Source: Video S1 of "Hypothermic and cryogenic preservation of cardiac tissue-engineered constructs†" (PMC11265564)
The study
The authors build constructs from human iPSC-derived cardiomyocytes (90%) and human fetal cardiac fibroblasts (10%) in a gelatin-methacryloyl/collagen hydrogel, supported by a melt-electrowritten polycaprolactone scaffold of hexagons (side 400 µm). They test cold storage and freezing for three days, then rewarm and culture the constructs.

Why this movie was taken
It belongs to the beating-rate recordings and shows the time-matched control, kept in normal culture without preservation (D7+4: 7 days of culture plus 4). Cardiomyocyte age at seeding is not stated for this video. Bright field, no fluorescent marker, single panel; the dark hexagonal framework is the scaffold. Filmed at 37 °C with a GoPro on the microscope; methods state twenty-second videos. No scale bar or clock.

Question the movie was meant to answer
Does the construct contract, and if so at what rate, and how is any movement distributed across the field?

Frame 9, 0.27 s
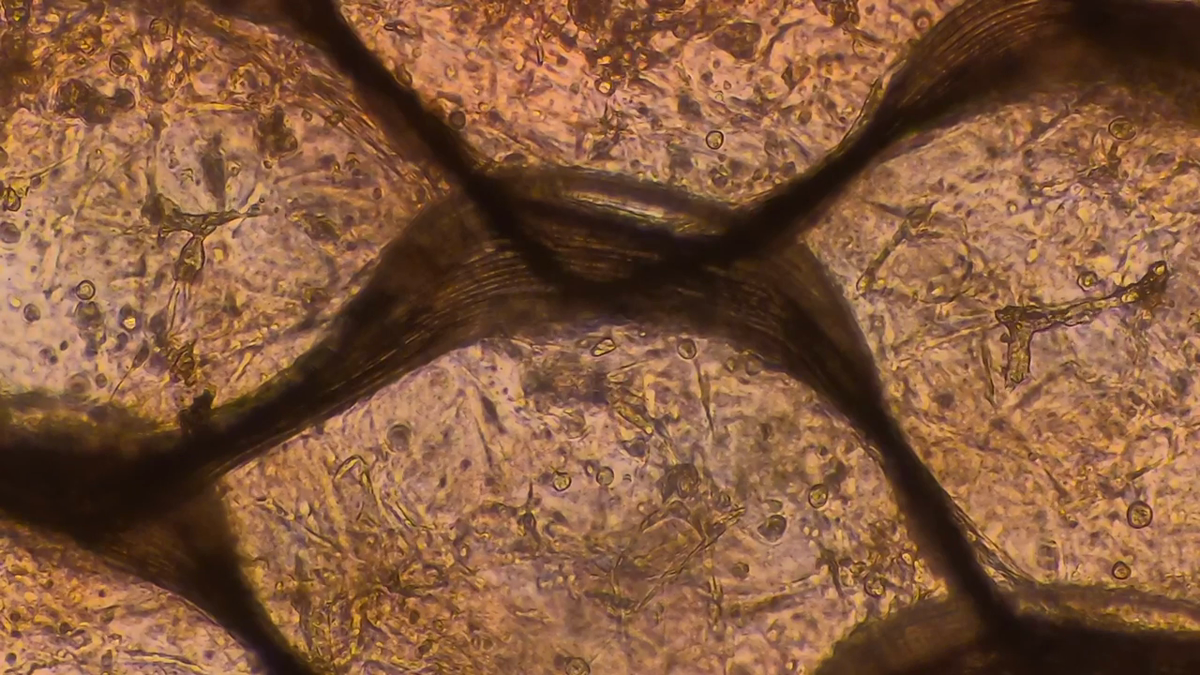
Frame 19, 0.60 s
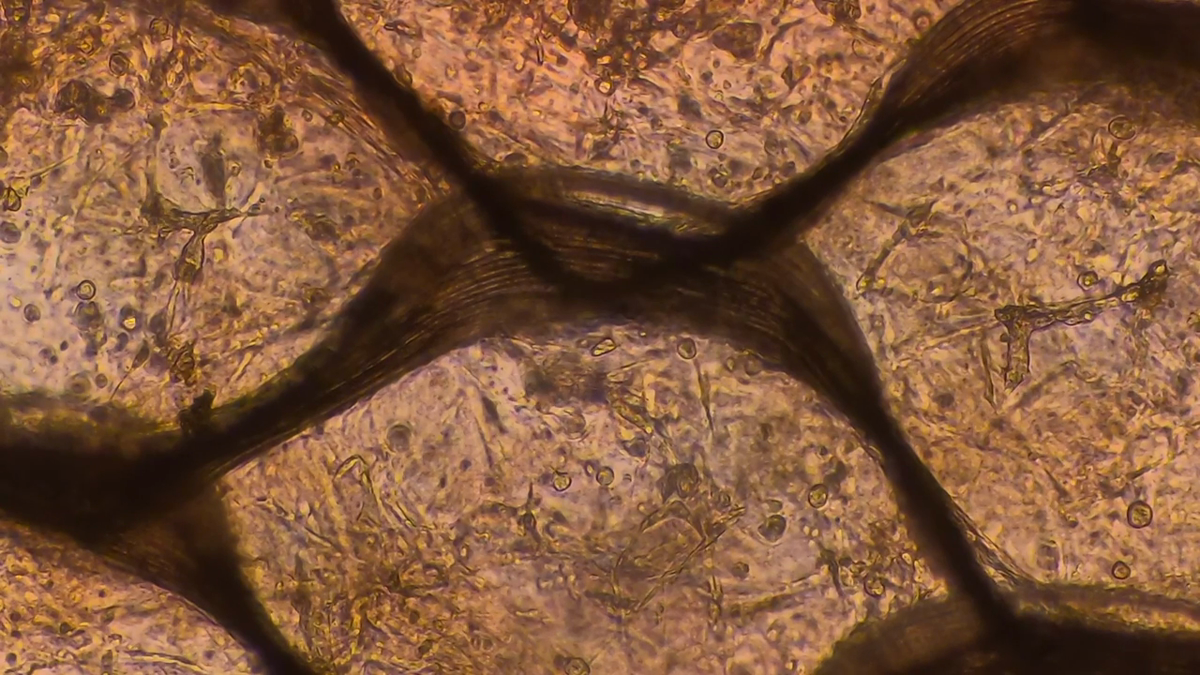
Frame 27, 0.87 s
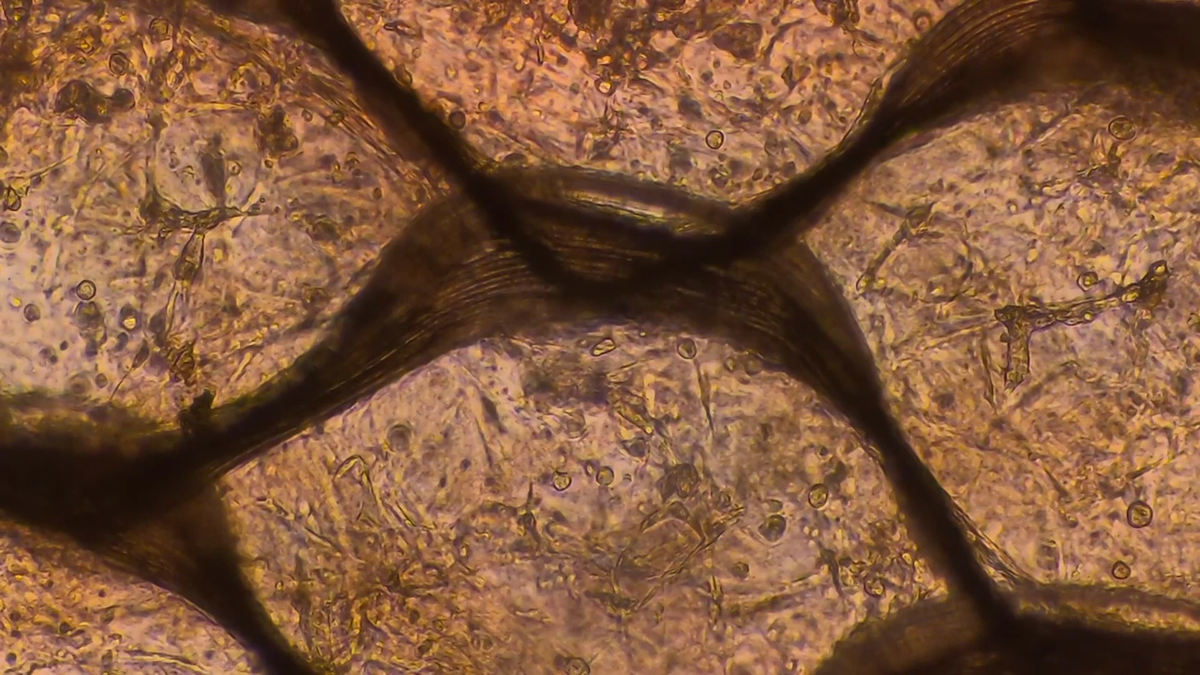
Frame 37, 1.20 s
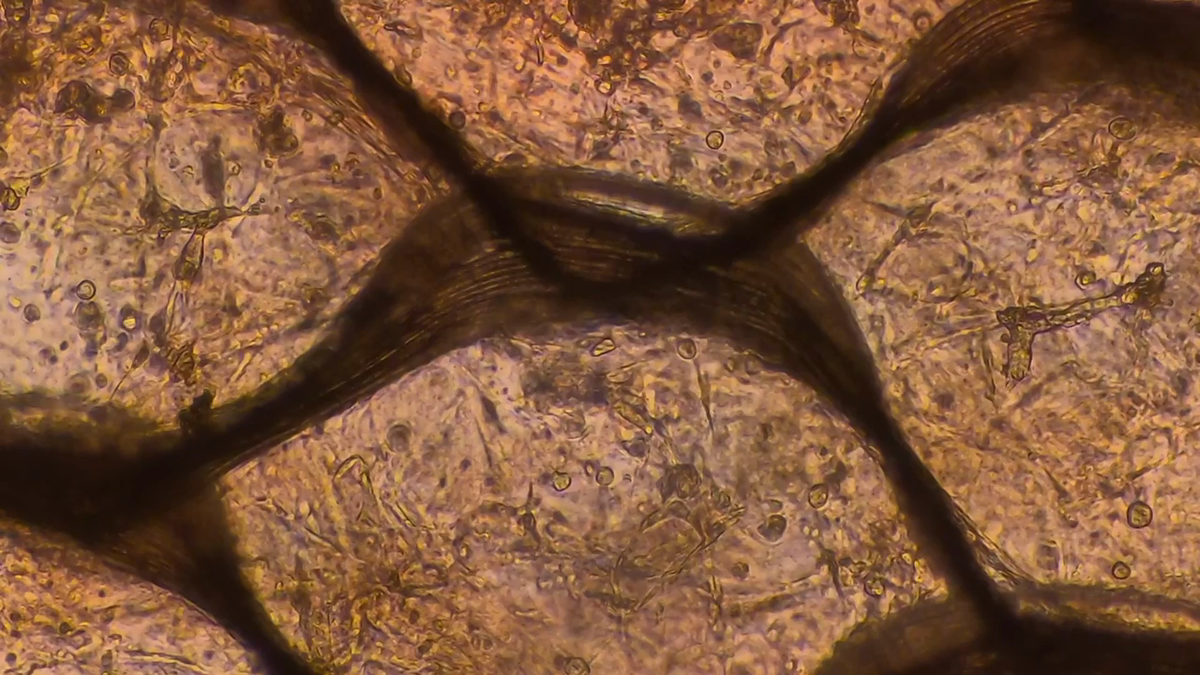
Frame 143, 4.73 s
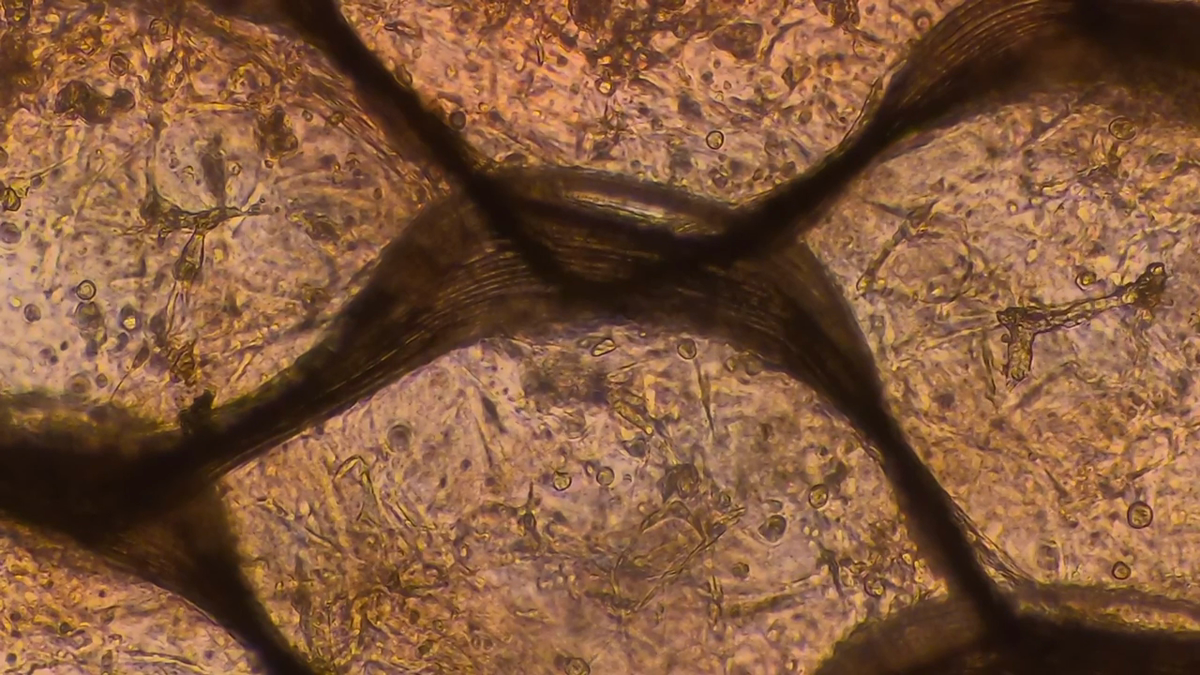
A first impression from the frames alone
Two contracting sites pass through coincidence without capturing each other. Seen: the upper clump starts about 0.20 s behind the left fork. It fires together with it near 3.9 s (about 3.87 and 3.89 s) and is about 0.36 s ahead by the last beat. The offset changes by about 0.06 s per beat, with no visible slowing around coincidence. Established: coupled oscillators usually linger or lock when their phases meet, and a single wave with a fixed delay cannot reverse its order. Inference: this crossing tests coupling more strongly than drift alone. It implies that any electrical or mechanical link between these pores is too weak to overcome a period difference of about 5%. A construct scored simply as 'beating' would then be several small hearts, and one beating rate would depend on the place chosen.

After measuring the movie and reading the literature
Two heart-cell clusters drift past each other
In one film of engineered heart tissue kept as the unfrozen control, two small beating spots in neighbouring pores have slightly different rhythms and slide past each other at a steady rate over ten beats, with no sign that either pulls the other into step.

What could not be tested comes first: there is no calcium or voltage record of this field, no pacing, and less than half a phase cycle was filmed. The missing coupling is an inference from timing in one pair, in one movie.

The construct beats, but not as one tissue. Motion traces separate sites with periods near 1.24 s (forked strand, left pore), 1.18 s (clump, upper pore), 1.21 s (right strand), 0.77 s (lower pore) and about 2 s (two sites, one close to the codec refresh period). The reader's pair holds up closely. Over ten fork beats the clump goes from 0.18 s behind, through coincidence at 3.90 s, to 0.38 s ahead, gaining 0.0605±0.0017 s per beat with 15 ms scatter and no curvature. Fifteen of 18 alternative boxes and thresholds agree; the other three missed a beat. Two parts of one strand stay together, so the method does not create drift. After about 11.7 s the file is a frozen picture.

The best explanation is two self-paced clusters without effective connection. A simple phase model puts coupling near zero; locking would need about 0.31 rad per beat, and 0.10-0.15 already fits poorly. Neither site's interval depends on the other's phase. Weak coupling, or coupling in unsampled phases, remains possible. The reader's point about dwell needs correcting: in that model slowing near locking lies about a quarter cycle from coincidence, so the steady drift from -0.15 to +0.31 cycle is the real test.

Not everything points to independence. None of 15 site pairs beat shuffled clocks at p<0.05, but that test is weak; fork and right strand are borderline (p 0.066), and the second left-pore site fired late in the fork cycle on 4 of 6 beats. So I claim nothing for other pairs. Nor is the scaffold wall shown to be a barrier: in control S11 two pores share one period, which also shows that the method finds coordination. Of five other movies, two show several rhythms (S8 only weakly), one a single rhythm, two no verdict.

The paper cites Video S1 as synchronised control, while elsewhere it describes clustered beating and warns that rate alone misleads. Its figures plot rates only, Fig. 1 only the timeline, and the supplement text holds no beating analysis. A later study of similar hexagon constructs reports only isolated beating clusters in GelMA, and independent rhythms of unconnected cardiomyocytes are long known. What remains new is one measured crossing with a rough coupling limit. Depending on the site, this field would score about 30 to 78 beats per minute (inference).

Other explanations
1. Coupling present but below locking: K up to about 0.1 rad/beat (a third of what locking needs) is not firmly excluded, nor is coupling acting only in unsampled phases (about 20%). Compatible with 'too weak to overcome 5%' but not with 'no coupling'.
2. One wave with changing delay or origin: constant 60 ms/beat drift through zero with steady periods at both sites is strongly against it (about 2%).
3. Passive tugging of one site by the other: predicts one shared period; against (about 1%).
4. Video or compression artefact: different periods within the same frames, a flat same-strand control and refresh times unlike either period are against it (about 1%).
5. The movie is really S2 (stored) and not the control: list and file order favour S1, but frames are unlabelled (about 5%). This changes the meaning for the paper, not the measurement.

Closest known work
Nearest: PMC13577836 (opened). Same: hexagonal melt-electrowritten PCL, 9:1 hiPSC cardiomyocytes to cardiac fibroblasts; 'in GelMA only isolated beating clusters were observed', fibrin coordinated. It also argues that tissue above and below the fibres rules out electrical isolation between pores. Differs: GelMA without the collagen blend; no per-cluster timing in the passages read.
PMC3123623 (opened): unconnected cardiomyocytes beat independently; a fibroblast bridge synchronises them, with lapses of under 30 beats. Differs: single cells on a chip. Its lapses mean ten unlocked beats cannot rule out intermittent locking.
PMC8178324 (opened): clusters with different intervals synchronise when attached and revert when separated. Differs: handled clusters, no hydrogel.
PMC12900431 and PMC13271624 (abstract openings only): phase resetting of hiPSC-CM spheroids; weak coupling in hiPSC-CMs.
Left as new: one measured 10-beat pass through coincidence, with a rough upper limit on coupling, in a control cited as synchronised.

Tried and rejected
- Independence of two sites inside one pore, which I first leaned on: too few beats (6) and 4 of 6 cluster late in the fork cycle; dropped from the claim.
- Right strand entrained by the fork: plateau and R 0.93, but p 0.066 and nine beats; left open.
- Interval dependence on the other site's phase: none found for fork or clump (p 0.89, 0.46); 9 and 7 intervals.
- Pairwise phase consistency as proof of independence: low power, not used as proof.
- Beating that stops at 11.7 s: frozen picture.
- S11 site at 4.48 s, sd 0.02, twice the 2.24 s field rhythm (R 0.98, n 18): a separate 2:1 lead, not pursued.
- S2, S7: too little clean signal.

